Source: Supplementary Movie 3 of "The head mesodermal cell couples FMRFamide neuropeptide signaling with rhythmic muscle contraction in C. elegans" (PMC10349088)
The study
The authors study the defecation motor program, a rhythmic behaviour of about 50 s period that includes a contraction of the neck muscles (aBoc). They image calcium in freely moving worms and use mutants to ask how the intestine, the motor neuron AVL, the head mesodermal cell (hmc, an H-shaped cell with processes running along the dorsal and ventral neck) and the neck muscles are connected.

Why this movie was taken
It shows one cycle in a day 1 adult lacking unc-9, which encodes an innexin (gap junction subunit). GCaMP6 is expressed in AVL and hmc, and GCaMP3 in the intestine; all are green and brighten when calcium rises, so the cells are told apart by position and shape only. aBoc is scored from displacement of the terminal bulb of the pharynx towards the anterior intestine. Single panel, 20x objective, recorded at 4 frames per second; playback speed is not stated. No clock or scale bar is visible in the frames supplied.

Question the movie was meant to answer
Without unc-9, does calcium change in the intestine, AVL and hmc during a cycle, when and where, and does the neck contract?

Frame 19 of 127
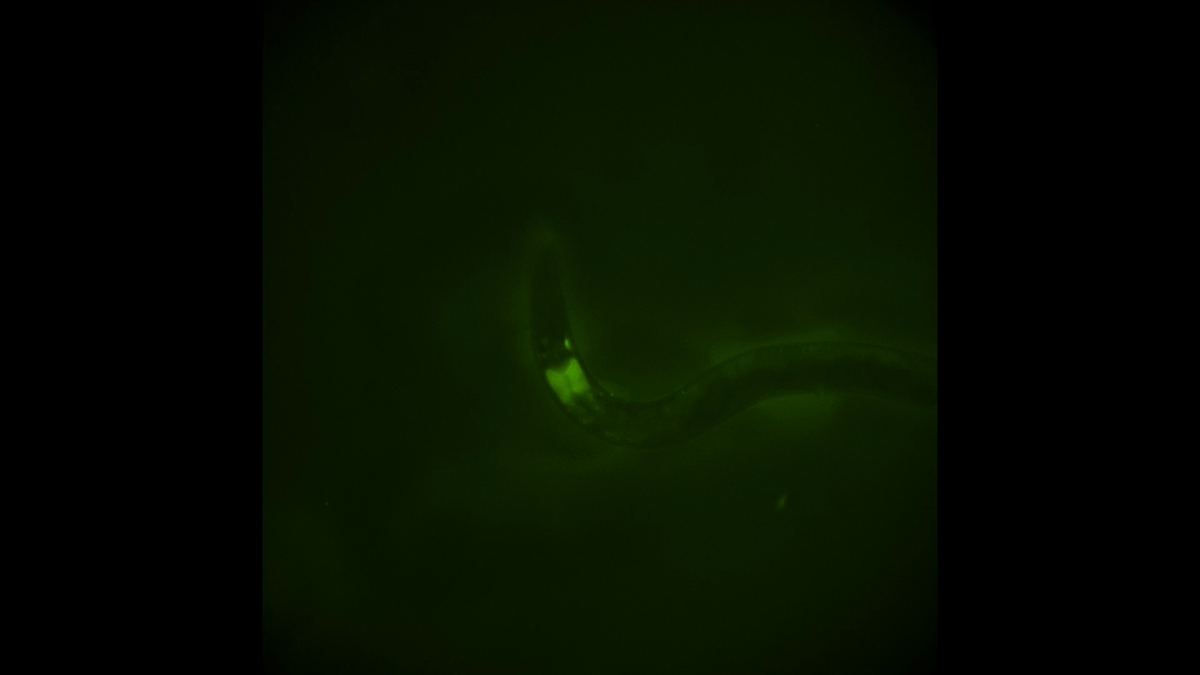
The defecation motor program joins a gut pacemaker to nerve and muscle. From other work, about every 50 s a calcium wave runs forward through the intestine (PMC9374441), which releases a peptide, NLP-40, that excites AVL (PMC9120479). The hmc lies near the neck muscles and could relay a signal to them; their contraction, aBoc, drives the terminal bulb back toward the gut. UNC-9 forms gap junctions, so its loss could block the chain wherever cells depend on direct coupling. The movie asks which calcium signals survive and whether the neck still contracts.

The worm now appears to be between motor steps, although one frame cannot fix its phase. The most anterior intestinal cells form a bright paired block, with the lumen probably marking the seam between them. Their GCaMP3 signal sets a starting level; it could reflect strong expression as much as raised calcium, and the gut behind is much dimmer. The unlabelled terminal bulb presumably occupies the dark space ahead of the block's concave front face. The compact bright body beside it is probably the hmc cell body, which sits dorsally just above the bulb (PMC12377808); fainter spots on the opposite side of the neck, presumably ventral, probably include AVL. No long hmc processes glow along the neck, so there is no sign of strong hmc activation. The body is bent, so aBoc will have to be judged from bulb-to-gut distance, apart from steering.

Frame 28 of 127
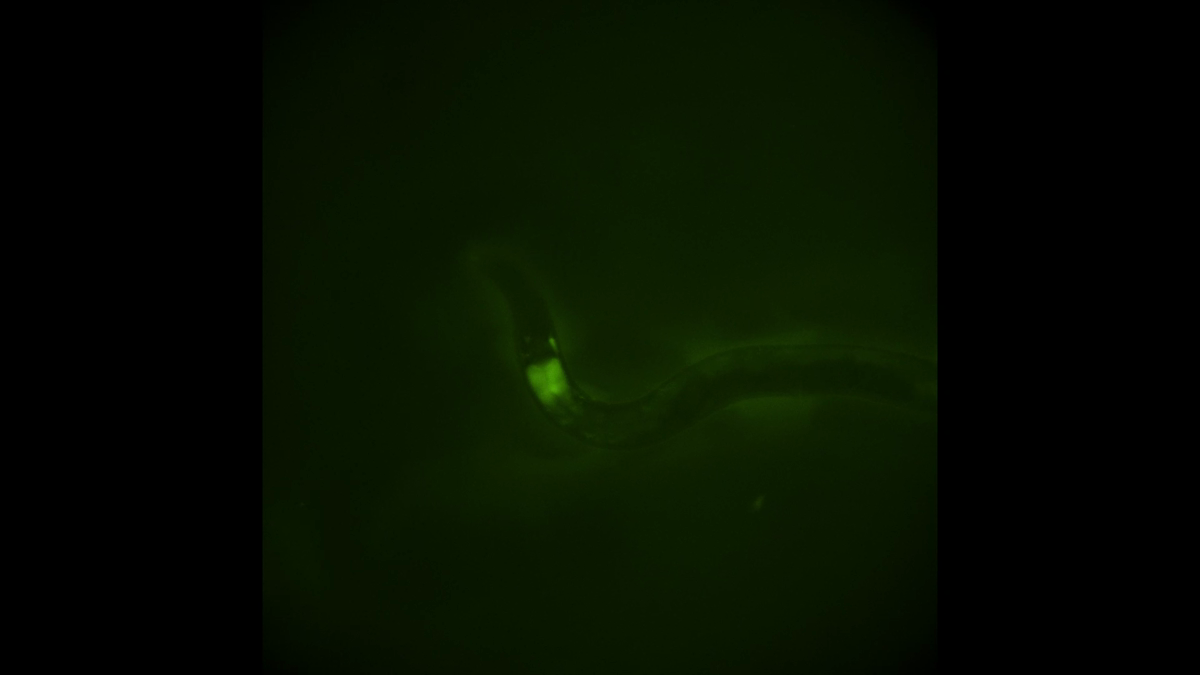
The anterior intestinal cells may be starting to raise calcium. Their GCaMP3 signal climbs modestly, mainly in the second half of the interval, and is strongest at the rear of the pair beside the lumen seam. A rise that begins at the rear would fit the known back-to-front wave reaching these cells, and it would be expected if the gut pacemaker does not need UNC-9. The evidence is still weak, because the seam also blurs as the worm moves, so a shift in focus or a slight roll could account for part of the gain.

The neural and mesodermal side shows no matching response. The compact cell beside the bulb looks longer, drawn out toward the gut, but not clearly brighter, and no hmc processes light up along the neck. The head swings away from its earlier curve, a steering bend made by body-wall muscle. The bulb space in front of the gut remains open, with no clear backward jerk, so I would not score aBoc here.

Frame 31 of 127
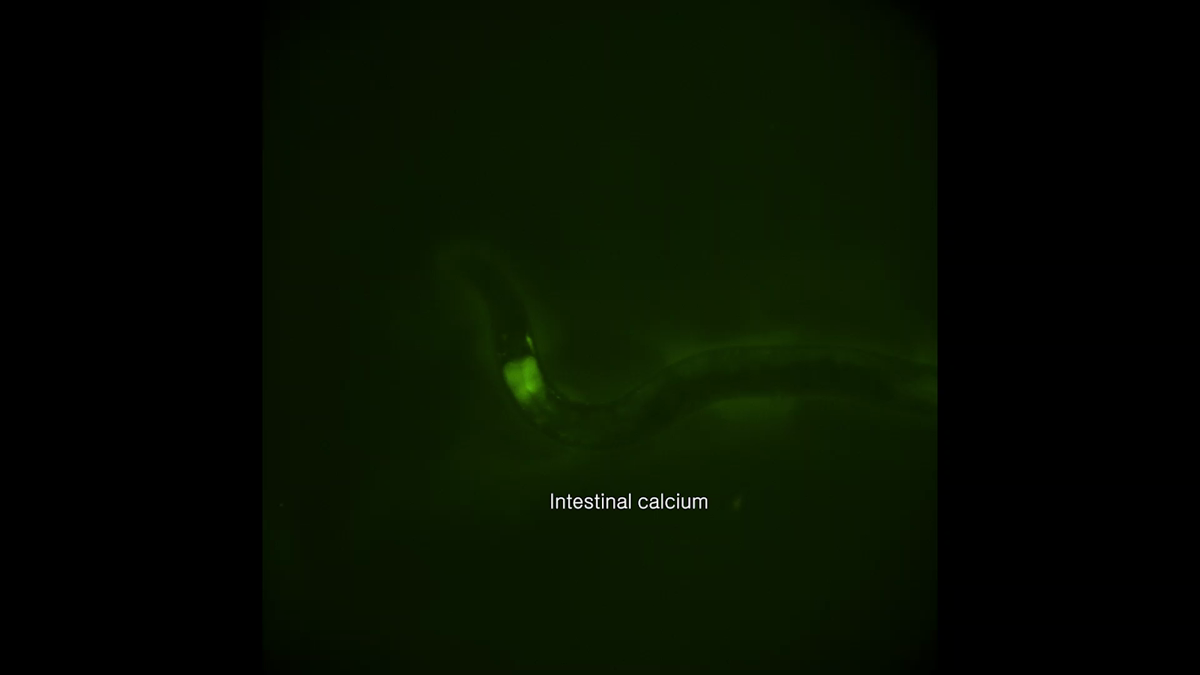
The intestine has probably entered its calcium phase, so the gut pacemaker appears to run without UNC-9. The authors' caption "Intestinal calcium" appears here and supports my earlier tentative reading of a rise. The pixels add little: the anterior cells stay bright, with GCaMP3 signal strongest along one side of the lumen seam, but the block as a whole is no brighter than in the last note. No wavefront crosses the dim gut behind it, so the direction of spread is not visible. A surviving rhythm would make sense, since other work ties the pacemaker to IP3-receptor calcium release, and intestinal cells couple through a different innexin, INX-16.

Downstream cells have not answered yet. The compact cell beside the bulb looks thinner, with a tail pointing toward the gut, but does not clearly brighten, and no neck processes light up. The gap between that cell and the gut is unchanged, so there is still no sign of aBoc.

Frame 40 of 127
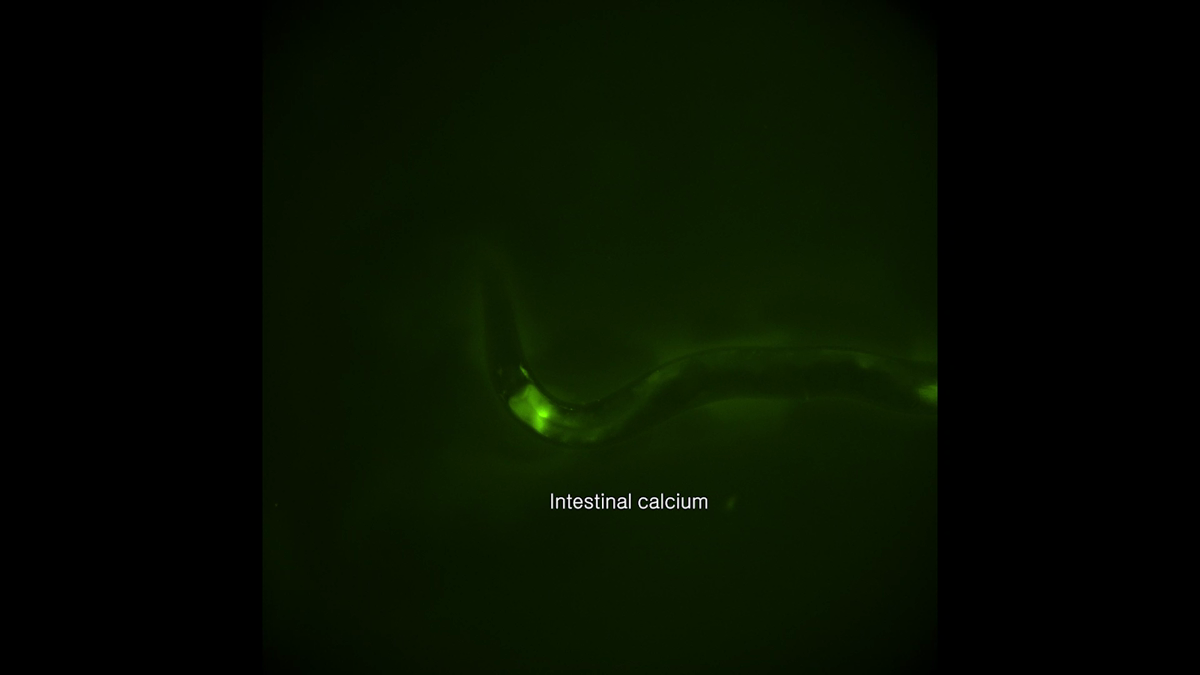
The intestinal cells are now clearly raising calcium, so the gut pacemaker still works without UNC-9; the caption no longer has to carry that reading. GCaMP3 climbs steadily at the rear of the anterior pair, first beside the lumen seam and then across both sides, while their front half changes little. The most tailward stretch of gut in view lights up over the same second and gains proportionally more, nearly doubling, while the midbody between is only starting to brighten. Weak expression may hide the midbody's onset, so I cannot trace a continuous front, but a strong early rise toward the tail and a rear-first rise in the anterior pair both fit calcium advancing toward the pharynx.

AVL and hmc show no matching response: the compact cell beside the bulb holds its brightness, the faint spots opposite it do not change and no neck processes light up. The head and anterior gut slide tailward, and the midbody slides back by a similar amount along its own track. The visible body is therefore backing up, perhaps helped by a posterior contraction out of view, rather than shortening between neck and midbody. Because the compact cell also keeps its distance from the gut, this is not evidence of aBoc.

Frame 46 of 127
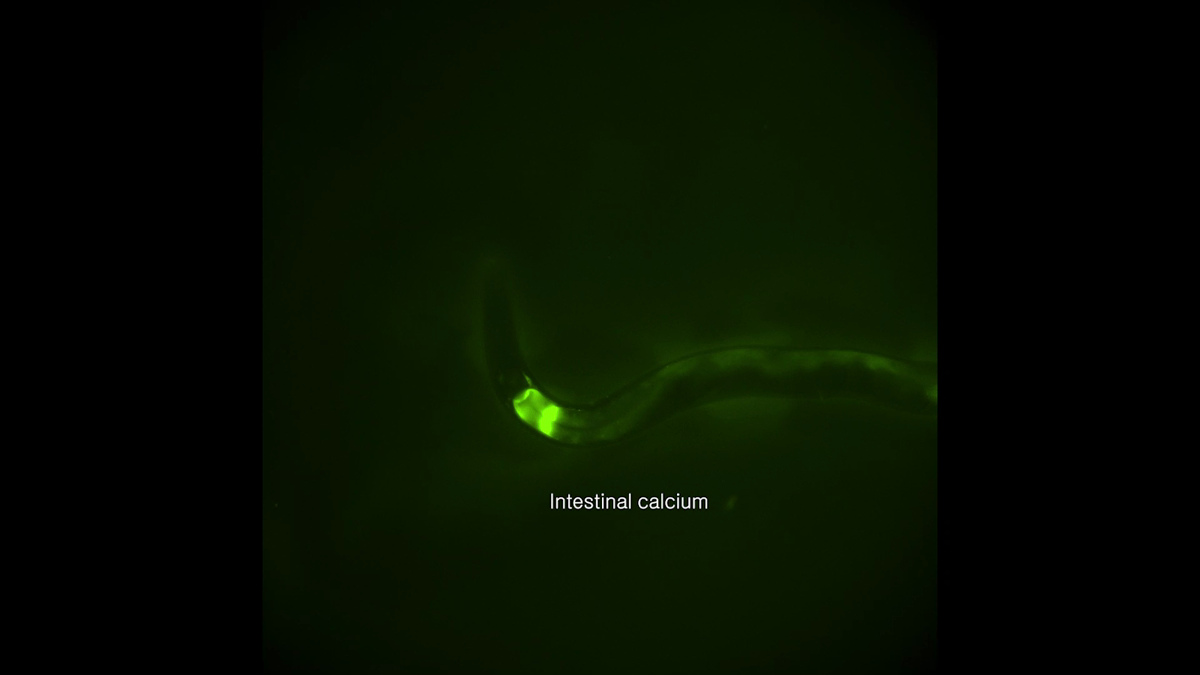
The calcium wave is now filling the anterior intestinal cells, so in this animal the gut signal reaches the pharyngeal end without UNC-9. The GCaMP3 rise spreads from the lumen seam into a solid, probably saturated band across the rear of the pair. The front rim facing the terminal bulb then lights up, while the cytoplasm between climbs less. This rear-then-front order strengthens the case for forward spread, though cell thickness or sensor level may exaggerate the edges. Midbody gut also brightens along a longer stretch; the part just behind the bright pair stays dim, probably from weak expression.

This is when NLP-40 release would be expected to excite AVL, but no response is visible yet. The compact cell looks slightly dimmer and less sharp, perhaps from focus, and no hmc processes light up. It sits a little closer to the gut, but the drift is small and the bulb is not resolved, so I would not score aBoc.

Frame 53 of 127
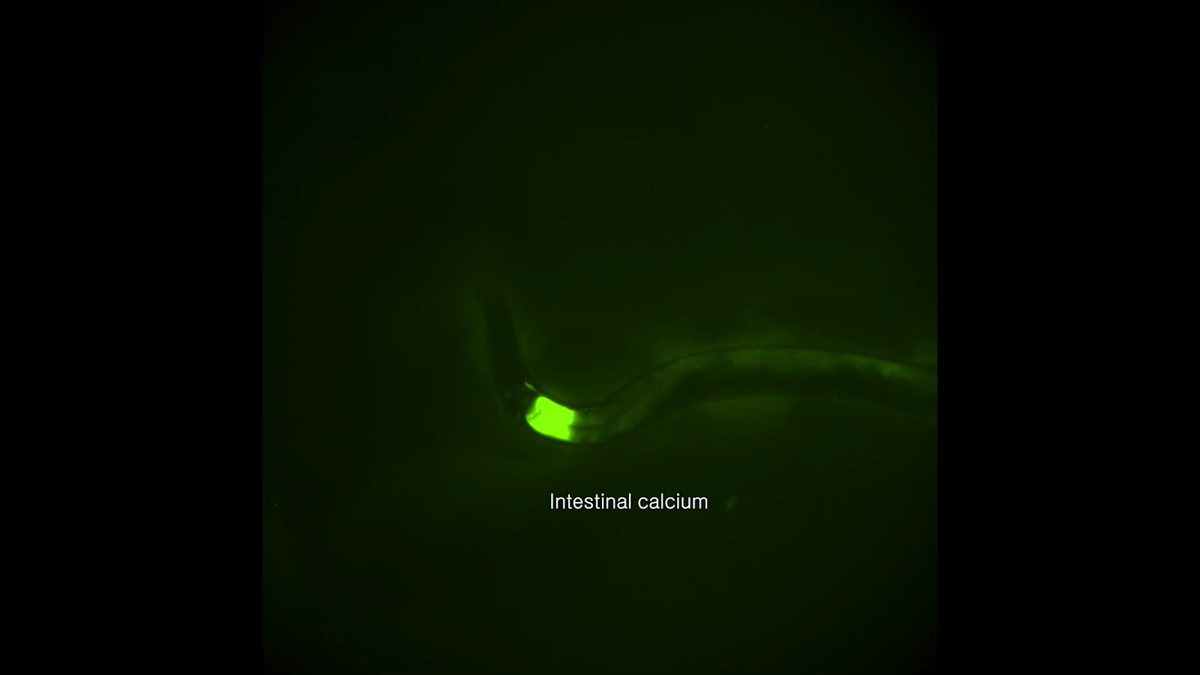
The anterior intestinal cells now reach the steep part of their calcium rise. GCaMP3 first climbs in the cytoplasm between the bright rear band and the front rim; within a few frames nearly the whole pair saturates, leaving only a dim groove at the front, probably where the gut lumen meets the pharyngeal valve. A slow build-up followed by rapid filling fits regenerative calcium release through IP3 receptors. Saturation hides the peak. Meanwhile the midbody gut fades slightly, which would fit the signal passing forward as cells behind recover, though a focus change could also dim it.

AVL would be expected to receive NLP-40 about now, yet no clear response shows. The compact cell beside the bulb is sharper than before and may be slightly brighter, but it has also turned, so this could be focus or stray gut light. No hmc processes light up along the neck. Head, compact cell and gut shift tailward together with little change in spacing, so this looks like body movement, not aBoc.

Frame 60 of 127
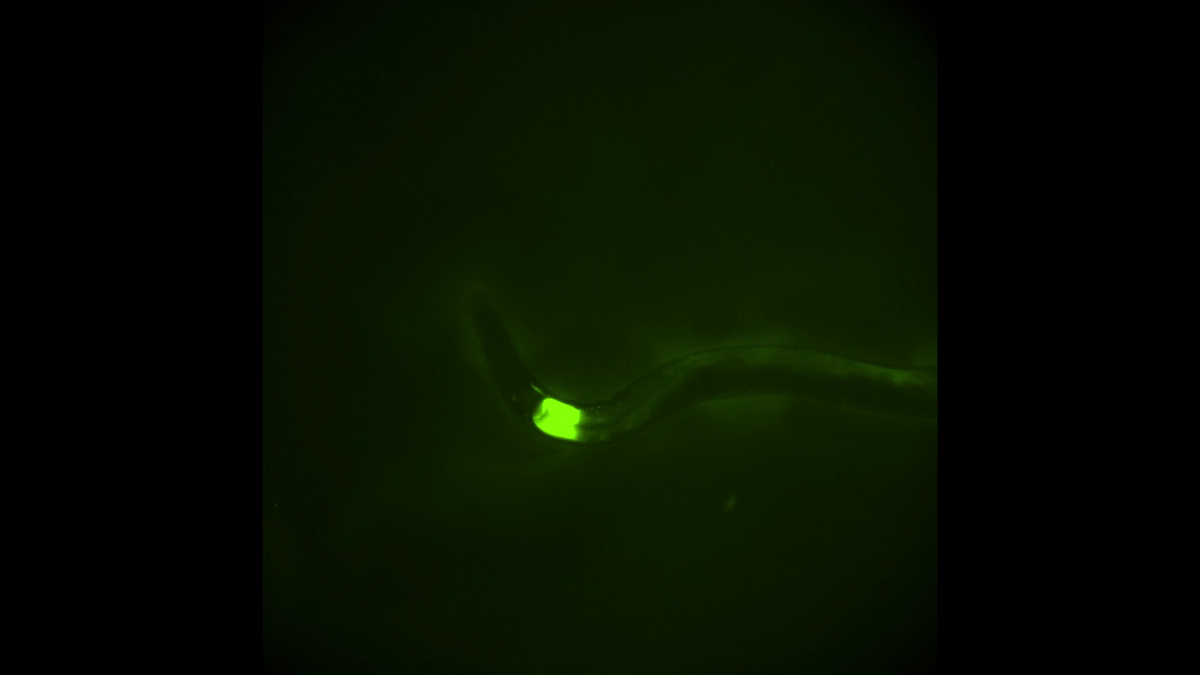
The anterior intestinal cells hold their calcium high, with no sign of the signal passing on to AVL or hmc. GCaMP3 stays saturated through nearly all of the pair, so a peak or early decline could be hidden. The groove at the front looks slightly wider by the end, perhaps as calcium starts to fall there, but a small roll of the lumen or valve could do the same. The midbody gut fades a little further, in keeping with earlier recovery behind the front cells, though focus is still changing.

The compact cell beside the bulb shows no calcium rise despite sustained gut activity: it keeps its narrow shape and is no brighter, and the neck processes stay dark. If it is AVL, it has not yet visibly responded; if it is hmc, the relay to muscle is still silent. The head and gut shift tailward together, mostly at the end, while this cell keeps its spacing from the gut. That favours body movement over aBoc, though the bulb itself is not resolved.

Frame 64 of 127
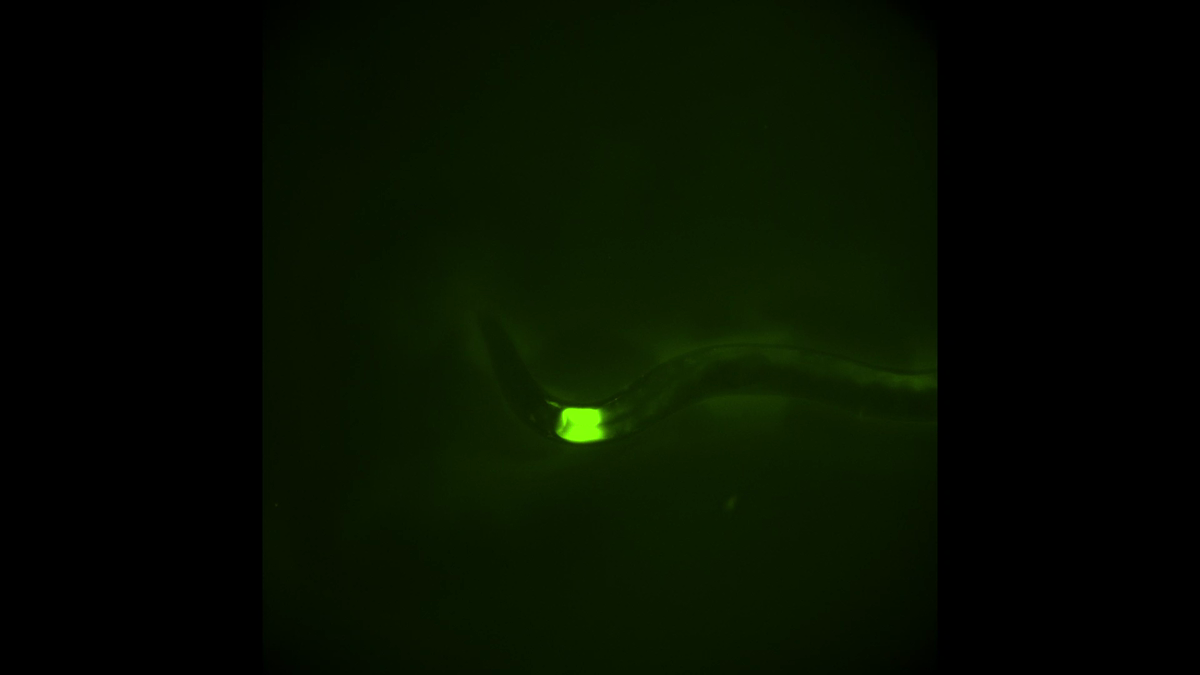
The anterior intestinal cells still hold high calcium, yet neither AVL nor hmc visibly answers. GCaMP3 stays near saturation through most of the pair. The dim groove at the front is a little broader, with a bright rim ahead of it. Calcium may be starting to fall there, but the pair also turns, so a changed view of the lumen or valve is just as likely. The compact cell beside the bulb keeps its brightness, the faint spots opposite it do not change and the neck processes stay dark.

The anterior body makes its largest tailward slide so far, mostly in one abrupt step at the end, and the gut swings to follow the bend while the midbody slides back inside an almost unchanged outline. This fits the worm reversing along its own track, although a pull from contraction farther back could add to it. In wild type, backward movement is likewise commonest between the posterior and anterior body contractions (PMC4657007), so the reversal may belong to the motor program. The compact cell and the faint spots in the neck travel with the gut at nearly constant spacing, so the neck has not clearly shortened. With the terminal bulb unresolved, I would not score aBoc.

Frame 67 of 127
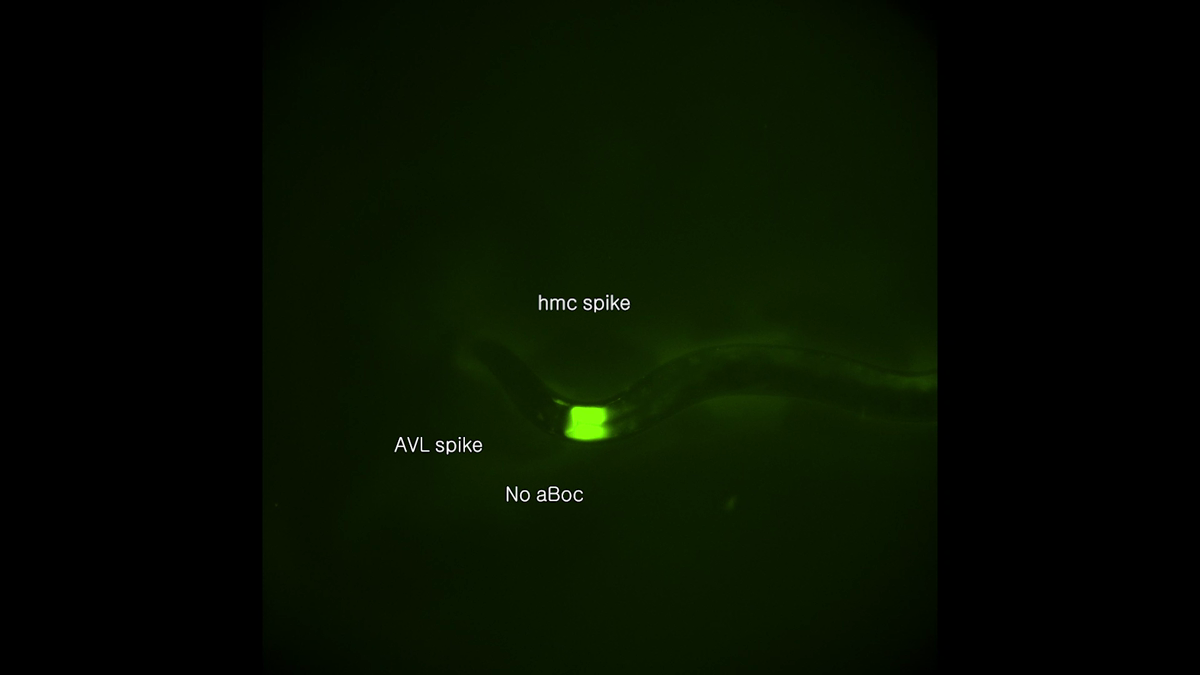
The authors' captions now mark an AVL spike, an hmc spike and no aBoc, but neither cell has visibly raised its calcium yet. The compact cell beside the bulb, probably hmc given the caption's placement, is no brighter than before beyond small fluctuations. The faint spots on the opposite side of the neck, where AVL should lie, are unchanged, and no process lights up. The labels may therefore announce the response slightly ahead of it, or mark a rise too small to see here.

The neck muscles do not visibly contract. The head straightens out of its bend and the anterior gut slides tailward, mainly in the last step, but the compact cell and faint neck spots move with it at nearly constant spacing, so this still looks like the tail end of the reversal.

If the spikes follow as labelled, signalling from gut to AVL to hmc can work without UNC-9, perhaps by peptides or other innexins, and the break lies probably between hmc and muscle. Muscle itself failing to contract remains possible. Intestinal GCaMP3 stays saturated; the lost front groove and reappearing seam suggest a roll.

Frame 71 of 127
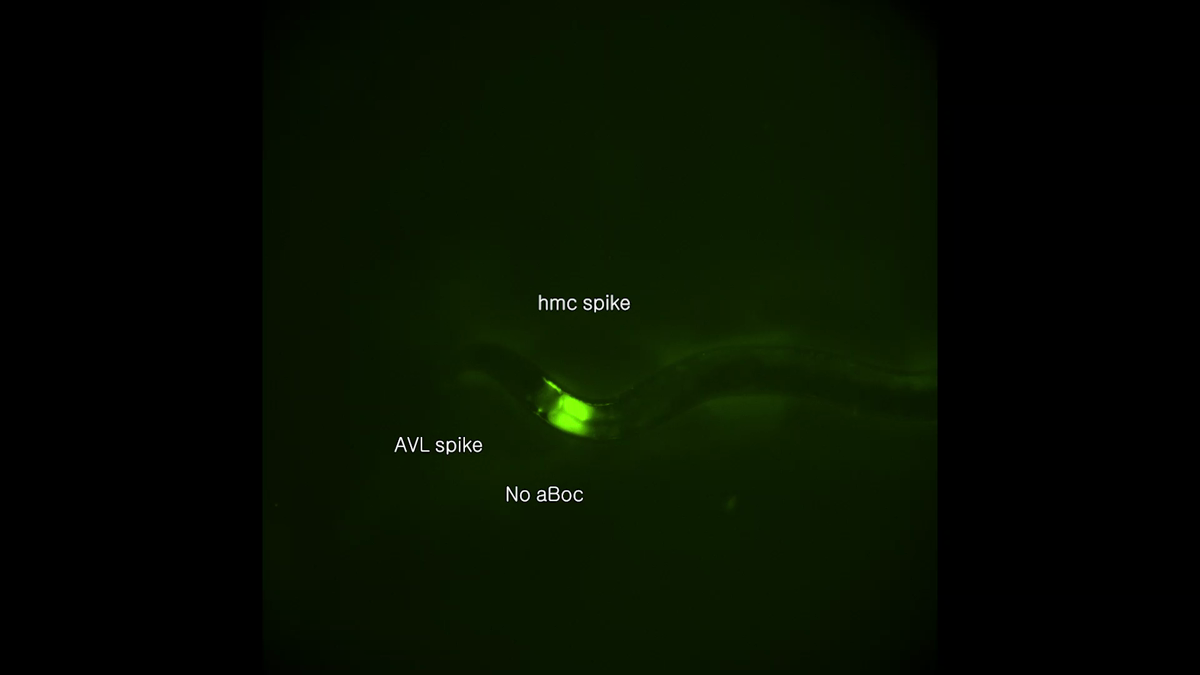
The hmc now fires visibly without UNC-9. In the last step the compact cell beside the bulb brightens strongly along its length, and a thin process beyond it lights along the same side of the body past the bright gut. That shape, the caption's position and known anatomy identify it as hmc, with its cell body and long posterior process on the dorsal side. Fainter signal now crosses the neck from the cell body to a small bright spot and a short process on the opposite side. This is probably where hmc's lateral processes wrap the pharynx and merge ventrally (PMC12377808), so I read these parts as hmc rather than AVL. A separate round spot farther forward on the ventral side is a better candidate for the AVL cell body, but it has not clearly brightened, so the AVL spike rests on the caption here. The gut pair dims slightly as hmc brightens, which favours a real calcium rise over sharper focus alone.

The anterior gut moves headward, ending its earlier slide, while hmc keeps its spacing from it. The blurred head and bulb do not allow neck length to be measured, so "No aBoc" rests on the authors' scoring. If correct, excitation reaches hmc but fails to produce contraction.

